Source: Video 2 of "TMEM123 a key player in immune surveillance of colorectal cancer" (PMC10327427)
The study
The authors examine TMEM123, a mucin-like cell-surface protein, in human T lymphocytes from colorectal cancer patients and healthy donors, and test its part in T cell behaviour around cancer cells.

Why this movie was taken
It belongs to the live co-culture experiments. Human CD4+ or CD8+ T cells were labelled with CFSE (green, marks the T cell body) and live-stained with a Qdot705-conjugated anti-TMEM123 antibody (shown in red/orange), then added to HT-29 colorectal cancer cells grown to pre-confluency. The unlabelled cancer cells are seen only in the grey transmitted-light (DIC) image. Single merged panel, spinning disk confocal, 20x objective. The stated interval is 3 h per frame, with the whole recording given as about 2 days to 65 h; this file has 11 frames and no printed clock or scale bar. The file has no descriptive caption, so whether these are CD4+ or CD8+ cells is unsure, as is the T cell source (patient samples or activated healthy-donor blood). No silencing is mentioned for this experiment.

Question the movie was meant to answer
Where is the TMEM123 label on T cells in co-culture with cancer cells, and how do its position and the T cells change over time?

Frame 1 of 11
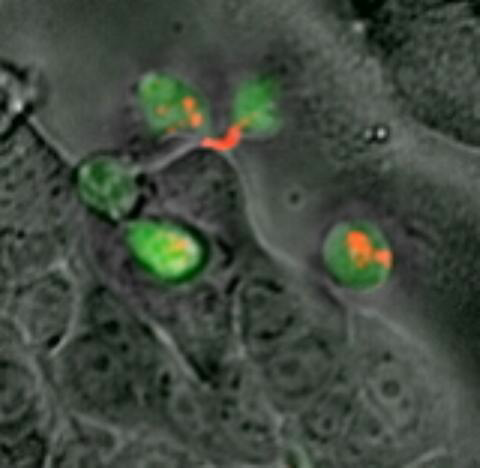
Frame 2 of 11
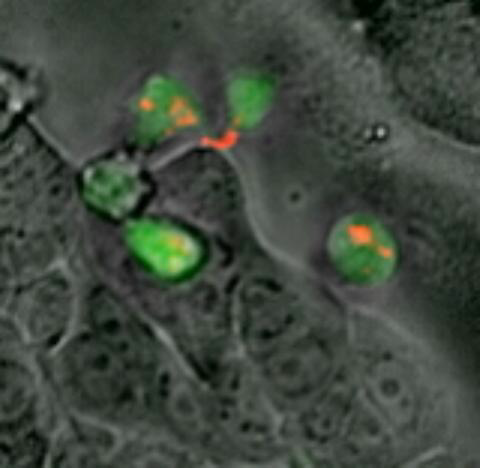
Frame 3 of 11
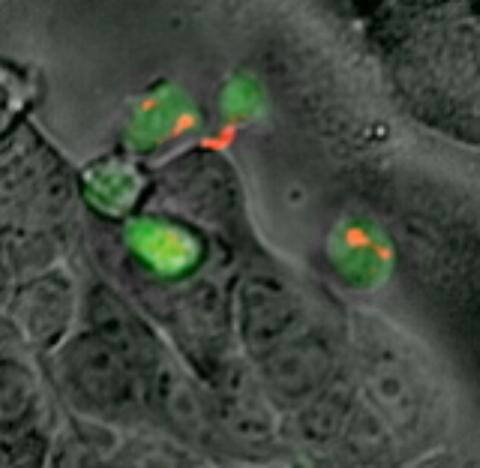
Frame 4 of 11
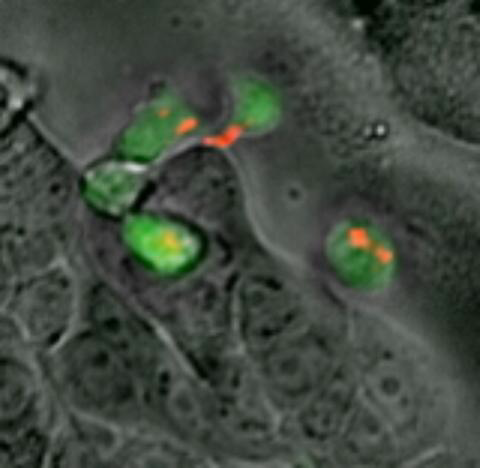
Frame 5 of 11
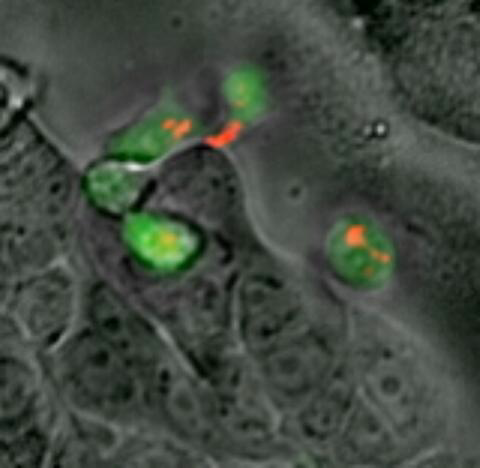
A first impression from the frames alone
The cancer sheet is too static for a 3 h interval. Seen: HT-29 borders, nuclear detail and the scattered dark granules in the marginal cell keep almost the same arrangement in all frames, and the particle beyond the edge stays put. Known: organelles in living epithelial cells normally rearrange well within hours, and pre-confluent colonies grow and shift. Inference: the true interval is probably much shorter, or the HT-29 cells are arrested, stressed or dead. This would change how every T cell speed and the absence of killing are read.

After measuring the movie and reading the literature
Movie's stated three-hour frame interval looks wrong
The cancer cells in this movie barely change over 11 frames that should span 30 hours, while the T cells change shape in small traceable steps, so the frames were probably taken much closer together than 3 hours, although no original timestamp could be read.

What could not be tested comes first: there are no readable timestamps, no viability stain was found for this assay, and no HT-29-alone movie at a known interval is available. The true interval is therefore inferred.

What is seen: the HT-29 sheet hardly changes over 11 frames nominally 3 h apart. After removing a smooth drift of about 6 px, texture correlates 0.96-0.97 in 10 of 10 steps and 0.88 from first to last; two nuclei stay in place to about a quarter pixel. The margin moves by no more than 1-3 px, and about 10 cells show no division or death by eye. The frames are not copies: correlation decays with lag, and 27/133 dark spots in the sheet move more than 3 px against 1/133 in a static null, though only 3/60 in the upper-right cell. The same correlation finds obvious change in T cells.

Thirty hours is about a cell cycle for a growing line (established knowledge), and HGF-treated HT29 reshapes within hours. So either the interval is short or these cells are inert.

The T cells help to decide, because they do not depend on HT-29 health. The TMEM123 label recovers at least half its shape nearby in the next frame for 35/36 objects here and 18/18 in Video 1, against 89/388 in Video 3, which carries a printed 10 min clock. Whole-frame overlap agrees, including Video 4. The comparison is imperfect: T cells here are anchored and probably selected, while many in Video 3 crawl, and some of Video 3's clustered steps recover 0.56-0.63. HT-29 texture can also persist over 10 min. So minutes and tens of minutes are poorly separated; 3 h is what fits badly.

Video 1 shows the same static cancer cells and a similar drift. I put about 80% on an interval well below 3 h in these two movies and 65% on below 10 min. Dead, arrested or quiescent cancer cells remain possible at about 16% together.

The paper states 3 h frames for 65 h, says that 3 h is unsuitable for speed, and does not mention the discrepancy. Consequence: speeds, contact durations or 'no killing in 30 h' should not be read from this movie. The Fig. 6 graphs come from many fields and are not shown to be wrong. This is probably a labelling problem, not biology.

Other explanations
1. HT-29 dead, arrested or stressed, interval truly 3 h (about 10%). For: 0 divisions in about 10 cells; only 3/60 spots moved in the upper-right cell. Against: spread, intact cells; 27/133 spots moved in the sheet against 1/133 in the null; it does not explain T cell continuity. Untested by dye.
2. Live but quiescent HT-29 and pinned T cells, interval truly 3 h (about 6%). For: stable contacts were selected. Against: no margin growth, division or nuclear shift in two fields.
3. Interval 10-60 min (about 15%, part of the 80% for 'well below 3 h'). For: anchored T cells raise overlap; HT-29 can stay similar at 10 min. Against: label recovery 53/54 here against 89/388 at 10 min.
4. Copied or interpolated frames (<2%). Against: every T cell step differs and correlation decays steadily.
5. Z-stack shown as a movie (<2%). Against: constant sharpness and lateral T cell movement.
6. Blur hides fine granule motion. Partly true: little spectral power above about 0.15 cycles/px. It cannot hide border, nuclear or margin movement.

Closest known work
Nearest opened: PMC10327427 (source), which states 3 h and does not discuss the discrepancy; what remains is only the doubt about the time label of Videos 1-2.
PMC5190067 (opened): HT29 filmed every 5 min for 16 h, changing shape over hours. Differs: HGF scattering and scratch wounds, no T cells.
PMC8100528 (opened): human activated CD8 T cells on astrocytes or neurons, spinning disk, 0-28 um/min. Differs: other target cells; includes nearly arrested behaviour.
PMC3908945 (opened): average lysosome diffusion 0.071 um2/s. Differs: other cells, labelled lysosomes, 0.3 s sampling.
PMC11355451 (opened): stage relocation causes jitter and drift in multi-well time-lapse. Differs: other instrument and low magnification.
Seven searches returned no paper on the timing of this movie.

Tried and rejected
Raw correlation to frame 1 (misled by drift; aligned instead). The 'margin' region of a check held moving T cells and was not used. Step-by-step granule tracking accumulates whole-pixel errors; replaced by direct matching with a noise null. Rotation-aware registration of one Video 3 HT-29 cell gave 0.36-0.88 per 10 min: cells there are rounded, sharper and annotated, and the higher values go against using texture as a clock. Raw label overlap in Video 3 is affected by field shift; repeated with best shift and per label object at an equal physical search radius. Border tracking at x = 80 jumped between ridges and was discarded. Label fading as a clock: red sum falls by about a third after frame 1 then flattens, which dates nothing. Acquisition box in Fig. 6A: illegible. File metadata: only decoded PNGs.

